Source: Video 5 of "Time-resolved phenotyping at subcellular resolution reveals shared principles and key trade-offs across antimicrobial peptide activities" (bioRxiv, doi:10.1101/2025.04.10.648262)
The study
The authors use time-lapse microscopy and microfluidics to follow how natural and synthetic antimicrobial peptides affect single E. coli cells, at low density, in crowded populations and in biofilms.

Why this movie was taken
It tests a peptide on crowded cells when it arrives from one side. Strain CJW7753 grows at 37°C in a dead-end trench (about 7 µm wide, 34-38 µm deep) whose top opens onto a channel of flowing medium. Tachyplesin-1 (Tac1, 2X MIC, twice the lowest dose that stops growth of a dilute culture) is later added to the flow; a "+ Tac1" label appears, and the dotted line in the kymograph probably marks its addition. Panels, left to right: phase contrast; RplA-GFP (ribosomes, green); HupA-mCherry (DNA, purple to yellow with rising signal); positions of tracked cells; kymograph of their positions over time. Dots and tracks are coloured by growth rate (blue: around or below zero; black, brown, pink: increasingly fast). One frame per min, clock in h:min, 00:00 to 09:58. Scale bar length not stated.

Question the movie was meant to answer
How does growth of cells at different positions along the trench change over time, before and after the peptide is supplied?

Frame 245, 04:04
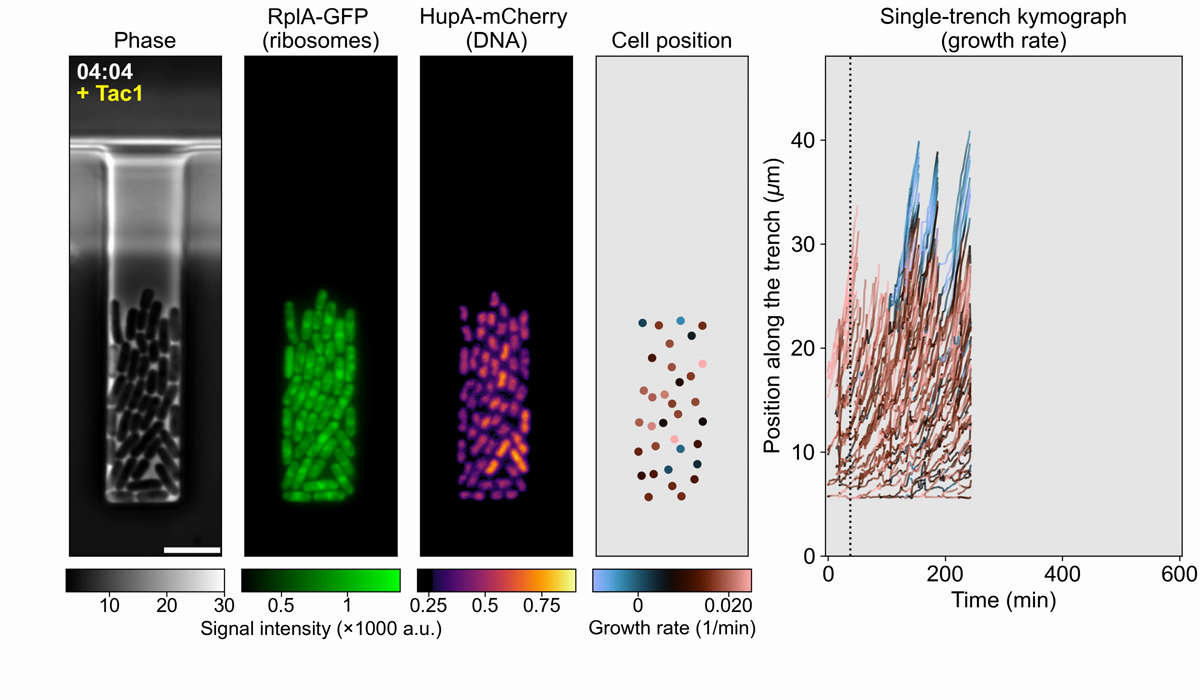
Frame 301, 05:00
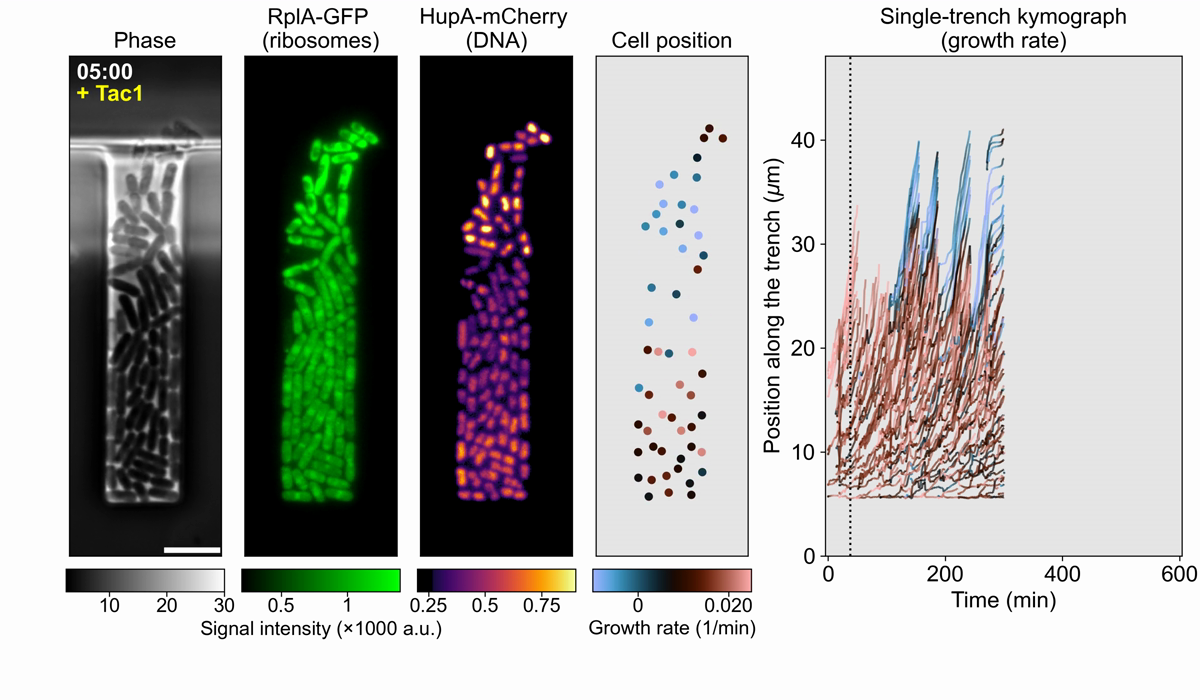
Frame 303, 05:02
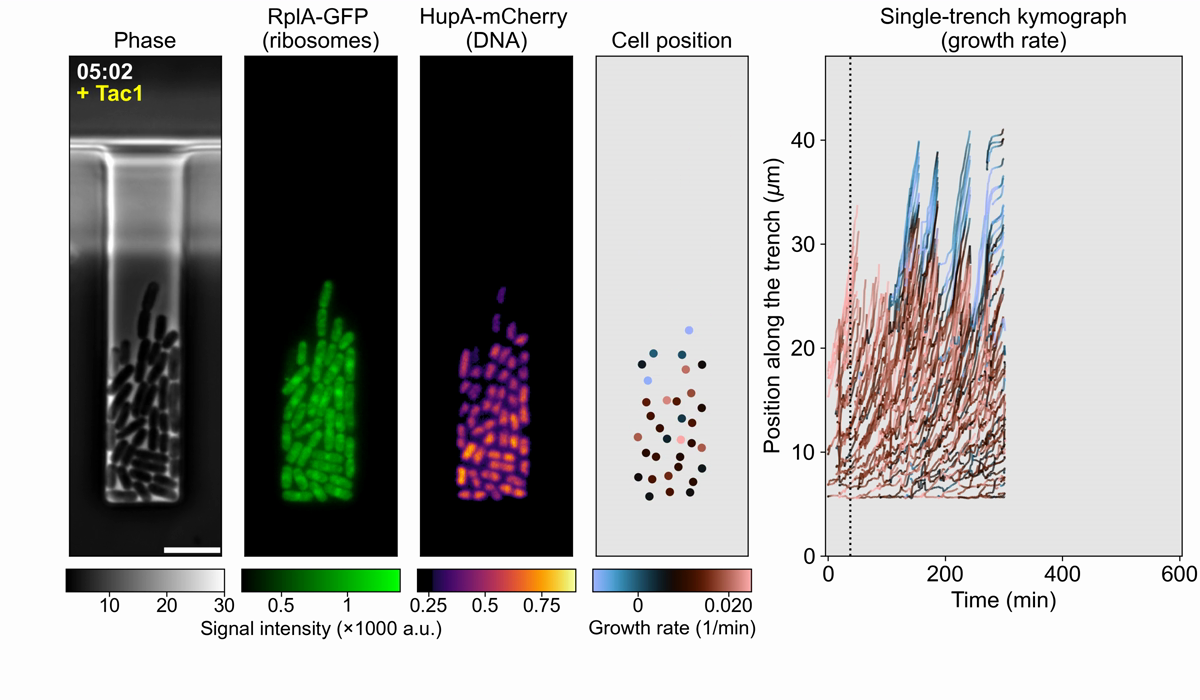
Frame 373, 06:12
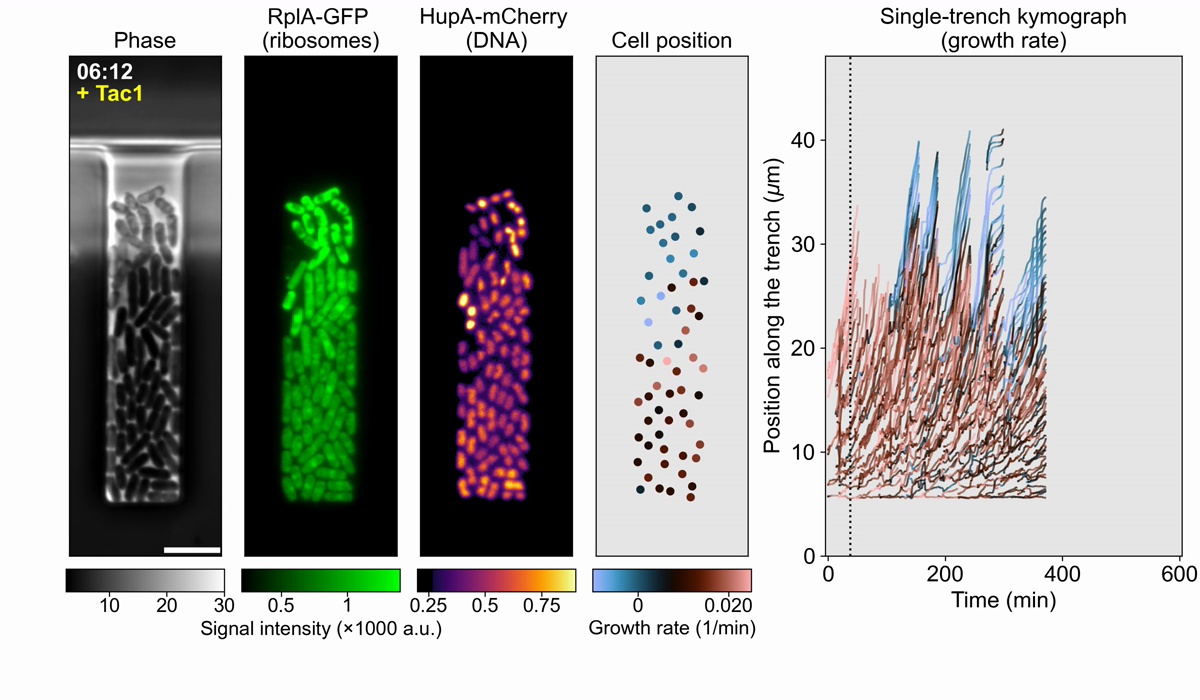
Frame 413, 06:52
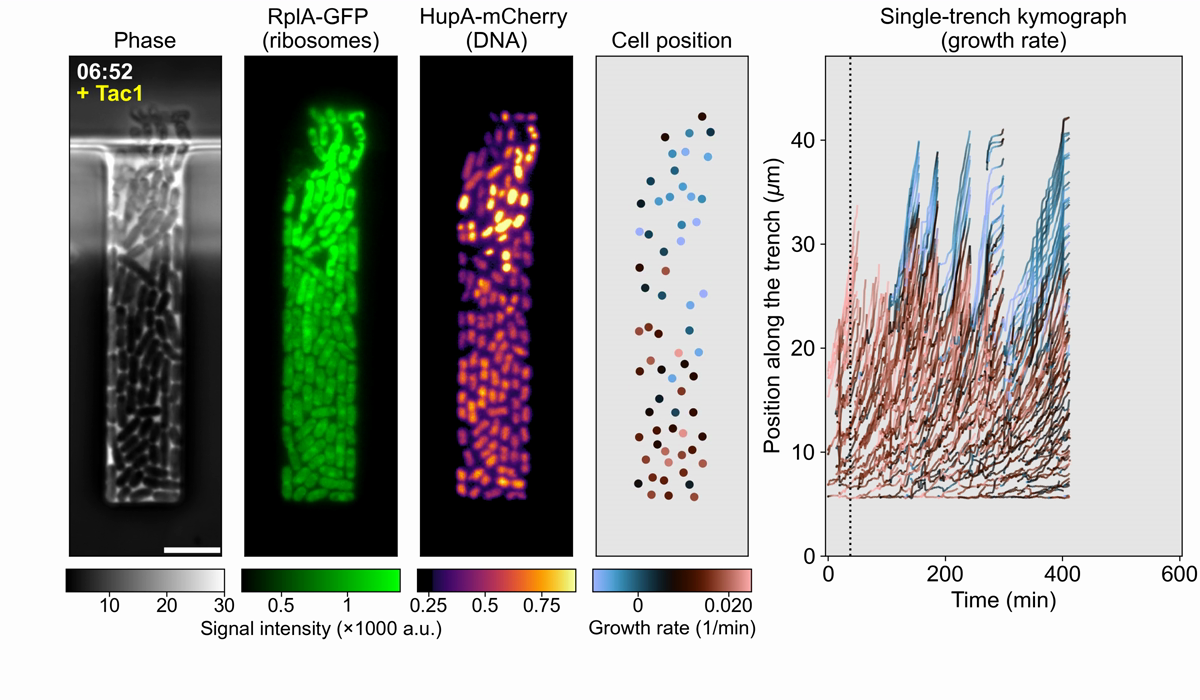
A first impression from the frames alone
A minority of arrested cells lose RplA-GFP but keep diffuse HupA-mCherry, and all those noted lie along the same wall. Most arrested cells stay full of ribosomes for an hour or more. The pinned wall cell instead loses most RplA-GFP between about 04:05 and 04:30, roughly an hour after arrest, and a few cells in the fifth cap are pale in phase with little RplA-GFP and diffuse HupA-mCherry. This suggests a second fate, leakage or ribosome degradation with DNA retained, rather than a later stage reached by every cell on the same schedule. Confinement to one wall hints at local exposure, shared lineage or wall contact.

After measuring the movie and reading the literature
A peptide-arrested bacterium slowly loses its ribosome signal
In one trench of E. coli exposed to tachyplesin-1, one measured arrested cell spread out its compacted DNA, slowly lost most of its ribosome signal and kept a diffuse DNA-protein signal for over two hours; a touching cell also lost its ribosome signal, and one or two more may have.

Not testable here: membrane state, lineage, other Tac1 trenches, and whether all arrested cells would do the same if kept. The claim therefore stays with the cells counted in one trench.

One cell shows the full course. It sits on the left wall with compact, bright HupA by 03:13. About 25 minutes later the HupA signal spreads, its peak falling from saturated to 171 between frames 218 and 226, while RplA-GFP is still 163. GFP then falls to about 35 by frame 276, with growing cells near 130 and the cell paling in phase. A rod evenly filled with HupA remains, level from frame 284 to 402. HupA is not simply kept, though: its box mean drops from about 204 to 85 before the plateau. Spreading explains part of this, and saturation hides how much was lost.

B, touching this cell, loses GFP from about 97 to 41 at frames 324-342, but its HupA was below the display floor at first and rose later. That differs from retention and may include neighbour glow. C and D dim by eye, but my boxes and line do not confirm it. So GFP loss is measured in 2 cells, suggested in 4, and the clean sequence is 1. In the cap at frame 388 low-GFP segments represent 2 cells among 33 HupA objects, growing cells included.

The wall claim does not hold as written. All four candidates lie in the left third, but B is off the wall and E on that wall keeps its GFP for 36 minutes. Two candidates touch the first, so they are not independent. Late SYTOX signal leans left in 5 of 6 trenches in Video 7 but varies in Video 8.

Is it a second fate? Right-wall cells kept GFP for 36-56 minutes measured and about 57 by eye. The first cell began to lose GFP at about 34 minutes and finished by 80. The controls weakly oppose one fixed schedule, but none was measured to 80 minutes. Variable timing of one late stage fits best. Leakage or degradation is inference from Tac1's known permeabilisation of both membranes.

The source calls late ribosome and DNA behaviour more variable and not carefully characterised. Figure 5C shows this trench without those channels; Figures S8, 3 and S4 were not opened. PMC6338858 reports nucleoid expansion and lasting permeability after LL-37. What is left as new is a timed order in one cell: a modest lead.

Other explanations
1. Defocus, bleaching or display artefact (0.05 for the main cell). Against: GFP falls from 163 to 35 with HupA on a plateau while growing cells hold about 130. For B's HupA rise, glow from returning neighbours remains possible.

2. All arrested cells do it if kept long enough (0.5). For: loss in the main cell began about 34 min after its condensed state was first seen and was nearly complete by about 80 min; measured controls were followed only 36-56 min, and the right pair reached HupA saturation only at about frame 444, so just 32 min of its series is at that stage. Against: the chain was already condensed at 541 and still bright by eye at 598 (57 min), the age at which the main cell had dropped to about 92; E shows no fall in 36 min. This weakly opposes one fixed schedule and does not exclude variable timing.

3. Exposure or contact at the upstream wall (0.1). For: 4 of 4 candidates lie in the left third, where only 72 of 405 bright-HupA sightings fall (repeated sightings, so no P value). In Video 7 late permeabilised signal leans left in 5 of 6 trenches. Against: B is off the wall, E on that wall keeps GFP, and in Video 8 the side varies between trenches.

4. Shared lineage (0.1): not traced.

5. Spread from a dead neighbour (0.05): B and D touch the main ghost and dim later, but n is 2 and D is by eye.

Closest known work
Nearest opened: the source preprint (10.1101/2025.04.10.648262, listed as PMC13420454): same movie, notes variable late behaviour without describing it.
PMC6338858, passages opened: after LL-37 the nucleoid expands somewhat, mixes with ribosomes, and membranes stay permeable long afterwards. Differs: another peptide, ribosomes partly frozen; the passages read show no gradual ribosome loss.
Openings only, not opened: PMC12226021 (tachyplesin heterogeneity and efflux), PMC9352351 (lactoferricins), PMC11774018 (LL37, non-growing cells).
Left as new: a timed order, HupA decondensation then GFP loss over about 50 min, in 1 cell.

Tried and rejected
- Template tracking of the main cell drifted about 12 px; replaced by hand-seeded boxes, which are contaminated at 240-244 and off-centre at 270 and 274.
- Extra search hits at 422-437 and 525-536 were ordinary transiently dim cells after washouts.
- A mid-trench cell with diffuse bright HupA at 560-599 is phase-dark and keeps GFP, so it is neither a ghost nor a counterexample.
- First right-wall control boxes missed cells; replaced by whole-object means, whose area grows, so glow or new neighbours may contribute.
- C's boxes and D's line did not confirm loss; those two are by eye.
- SYTOX side bias: leans left late in 5 of 6 trenches in Video 7, but varies in Video 8; glow is included in the threshold.
- A discrete second fate and a wall effect were dropped as claims: controls are too short and the counts too small.

